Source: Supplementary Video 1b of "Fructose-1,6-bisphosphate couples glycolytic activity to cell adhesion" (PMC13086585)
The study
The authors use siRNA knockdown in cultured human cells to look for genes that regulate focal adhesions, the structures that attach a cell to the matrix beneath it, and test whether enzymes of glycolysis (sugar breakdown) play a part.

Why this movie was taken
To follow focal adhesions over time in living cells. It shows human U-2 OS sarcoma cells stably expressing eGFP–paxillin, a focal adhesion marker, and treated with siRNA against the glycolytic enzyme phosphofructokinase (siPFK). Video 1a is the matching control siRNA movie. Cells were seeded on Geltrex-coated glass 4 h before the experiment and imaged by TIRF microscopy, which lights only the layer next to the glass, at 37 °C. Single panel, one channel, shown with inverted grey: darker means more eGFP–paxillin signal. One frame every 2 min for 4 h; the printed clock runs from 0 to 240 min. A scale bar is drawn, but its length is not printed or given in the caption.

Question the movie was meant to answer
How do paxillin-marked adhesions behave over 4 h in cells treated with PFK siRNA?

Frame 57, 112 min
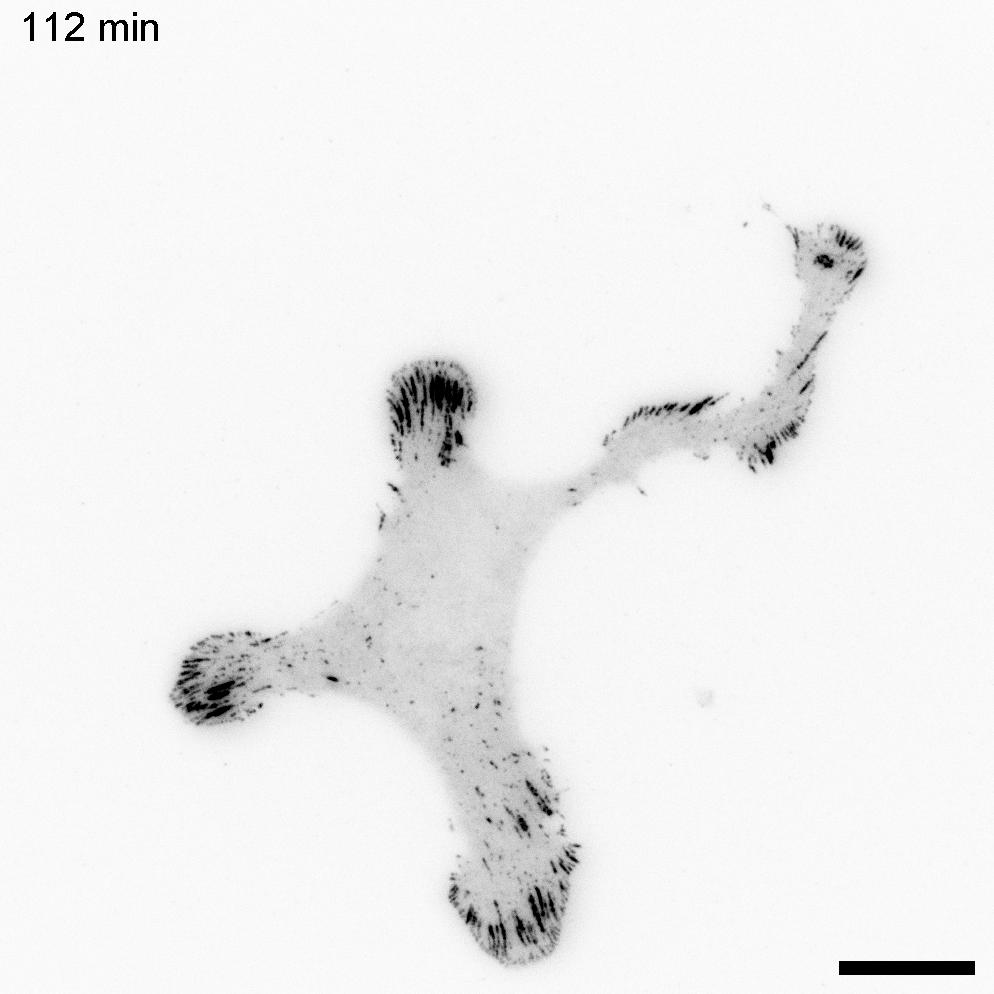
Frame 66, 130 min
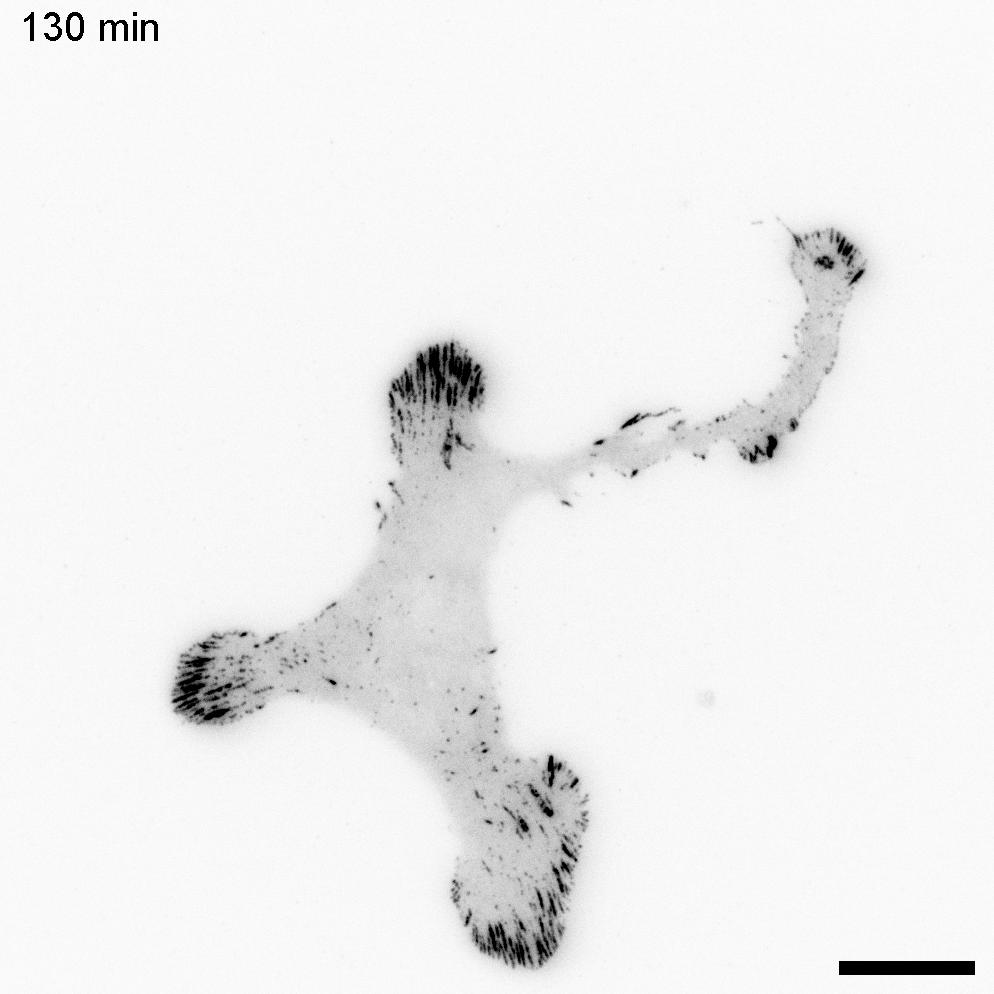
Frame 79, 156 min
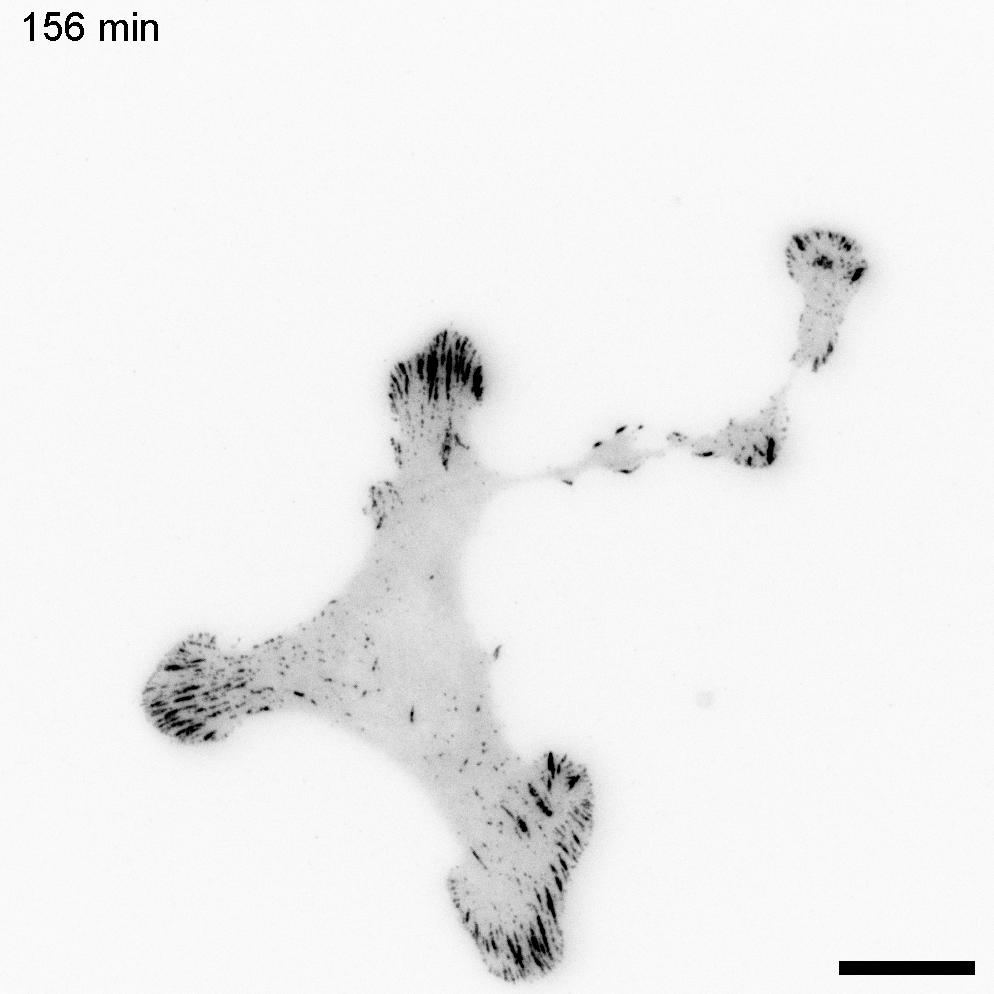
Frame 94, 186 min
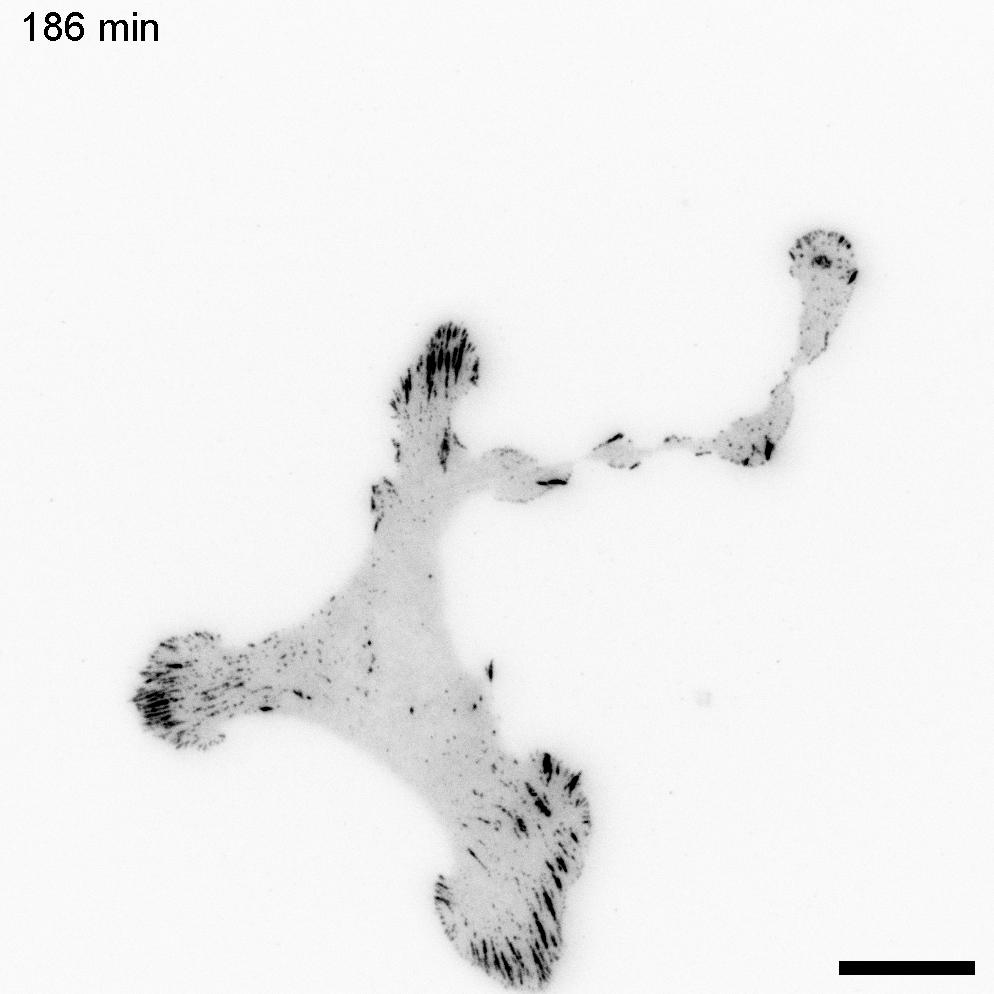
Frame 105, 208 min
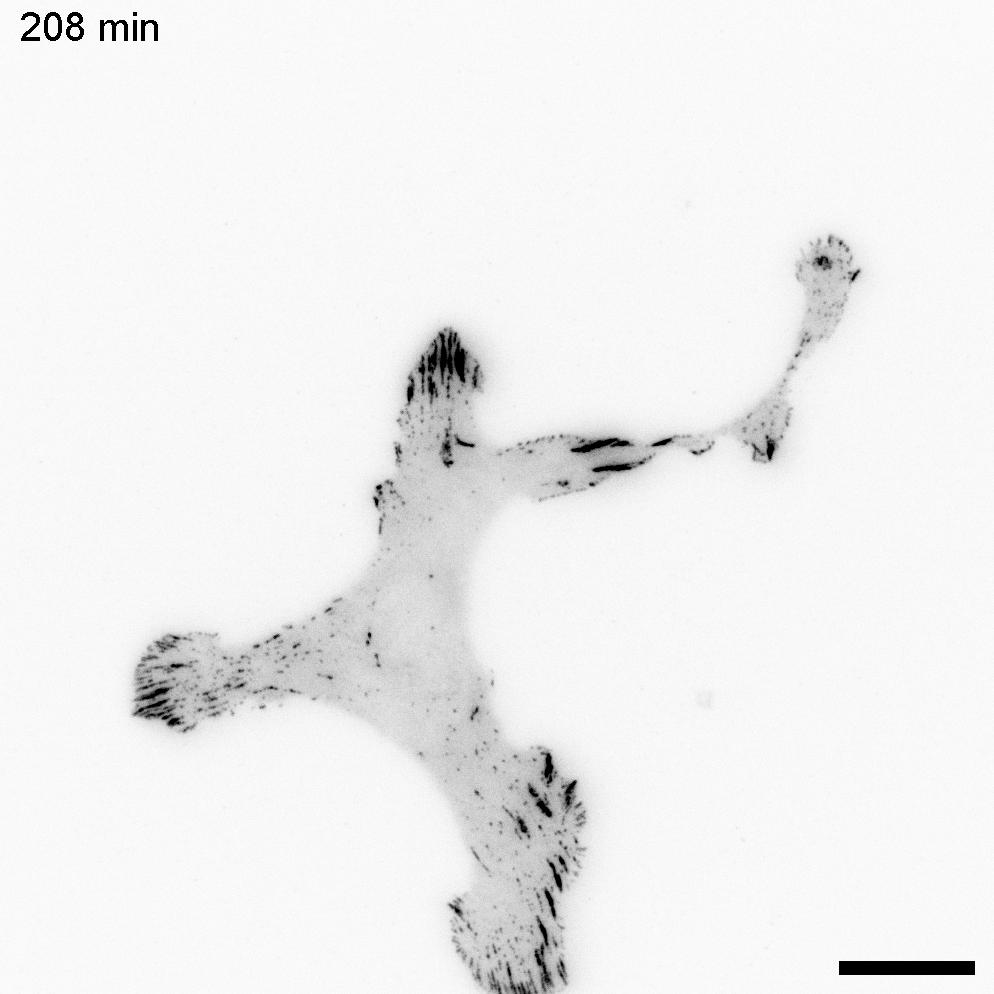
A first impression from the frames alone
An adhesion beside the old base plaque appears to turn to face the new wedge. Seen: at about 96-116 min a compact plaque lies beside the long-lived base plaque, roughly along the lobe axis. From about 122 min a small oblique arm remains at that site. As the wedge forms at about 192-218 min, the arm becomes a thick bar roughly perpendicular to the base plaque and pointing toward the wedge, so the pair forms an L. It thins again by about 232-240 min. Known: adhesions usually align with the pulling actin bundle. Inference: a new stress-fibre system from the wedge may have captured and redirected an existing adhesion, which would report the change of force direction from inside the cell. The notes describe the base plaque but not this arm.

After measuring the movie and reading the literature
One adhesion is rebuilt to face a new protrusion
In one cell, a single attachment site at the base of a cell arm was rebuilt in place over about two hours, so that its long axis swung by roughly 50 to 70 degrees towards a newly formed protrusion, while the attachment right beside it kept its direction; what pulled it round was not imaged.

The cause of this event cannot be tested here: only paxillin was imaged, with no actin, myosin or traction. What can be tested is whether one adhesion turned, and in one adhesion in one cell it did.

Beside the steady plaque at the base of the upper lobe lies a second, compact plaque. Its long axis runs at about 76-81 degrees at 96-114 min and at 11 degrees at 226 min by principal axis; a polar plot about its root gives a smaller turn near the root, from 69 to about 33 degrees. The neighbour stays at 84-102 degrees, so drift and focus are excluded. Close-ups show a thin tail sprouting on one side, the old body shrinking and a bent bar remaining. It is rebuilt, not rotated rigidly.

Continuity is good but not perfect. A ridge near the root is present in 73 of 73 frames, but further out it disappears between roughly 160 and 190 min, and signal falls about ten-fold. The arm also touches its neighbour in 44 to 73 of 73 frames, depending on threshold, and split-object overlap falls to 0.38 once. Two overlapping adhesions exchanging weight remain possible.

The reader's causal story is only partly supported. There are two swings, and the first, at 114-130 min, precedes the wedge. In the second, the arm first follows the nearby free edge (10 degrees off, against 38 from the wedge direction, frames 92-102) and only later lies closer to the wedge direction (12 against 25, frames 103-115); at the end it fits neither. Turn and wedge growth are half-way in the same frame, growth rates correlate weakly, and the arm turns back while wedge plaques persist. Edge arc first, wedge bundle later is plausible but inferred.

Of three other movies, one (siALDOA) has a clear similar event, one control has an ambiguous one, and one has none confirmed. This argues against a PFK-specific event, but no clear control case was found. The automated tracker missed the known arm, so its counts are not used.

The paper does not report it: Fig. 4a shows this cell only to 50 min and at another lobe, Fig. 5 shows other, fixed cells, and its measures are assembly, disassembly and new adhesions. The nearest paper opened, PMC6123675, describes adhesions across a stretch being lost and re-forming along it. What remains new is one adhesion redirected twice beside an unchanged neighbour: a new case of a known kind.

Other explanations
(1) Old plaque lost and an unrelated adhesion forms. For: distal arm absent for about 20-40 min, signal down ten-fold, contact with the base plaque, overlap as low as 0.38 at frames 63-64. Against: near-root ridge in 73 of 73 frames and visible stub. 0.15.
(2) An arc along the free edge does everything. For: arm within 10 deg of the edge at frames 92-102, and edge 6.5 px away. Against: at frames 103-115 the edge is 24 px away and 25 deg off, and in the first swing 19 deg off. Sole cause 0.3; part of the cause 0.6.
(3) Two overlapping adhesions, including an outgrowth of the base plaque, whose balance shifts. For: they touch in 44-73 of 73 frames. Not resolvable here. 0.25, overlapping with (1) and the main reading.
(4) Drift, focus or contrast. Against: steady, bright neighbour; no duplicated frames; authors' drift correction is whole-pixel shifting. 0.02.
(5) PFK-depletion effect. Against: clear match in siALDOA. But no clear control-cell case was confirmed, so a knockdown effect on frequency is not excluded. 0.1.

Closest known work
Nearest opened: PMC6123675, a theory of focal adhesion orientation under stretch. It cites experiments in which adhesions grow along tensile stretch, and in which adhesions perpendicular to a static stretch disassemble and reorient towards the parallel direction. Same: old axis lost, growth along a new one. Differs: imposed stretch and a model, not one adhesion changing as the cell's own shape changes. Left as new: two successive swings of one adhesion beside a steady neighbour, n=1.
PMC3718327 (opened by keyword): stress fibre types; ventral fibres end in adhesions at both ends and can form by fusion. A possible link between two adhesions; no turning adhesion in passages read.
PMC11217342 (abstract only): one adhesion slides and disassembles under local contractility; sliding, not turning.
PMC3726642 (abstract only): adhesion growth depends on actin flow more than tension.
PMC3810461 (abstract only): adhesion alignment under cyclic strain.
From memory, untested: Riveline 2001, Davies 1994, Chen 2013, which would make the principle well known.

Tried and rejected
Distal-segment tip angle: unstable when specks touched the object. Principal axis at frames 118-120: inflated width (16-17 px) shows merging, so the final turn-back relies on close-ups and polar data. Static speck as drift reference: too faint. Identity test without mask: always merged with the base plaque, repeated with watershed. Claim that the bar is collinear with the upper wedge plaques: dropped, since the box measurement did not support it. All-adhesion tracker: tracks swinging over 60 deg were main 0/22, 1a 2/38, 2a 3/50, 2b 21/138, but it missed the arm, the known positive, and several hits were mergers or round objects; not used to compare conditions. Claim that the event is not PFK-related because control cells show it: narrowed, as the control case is ambiguous.

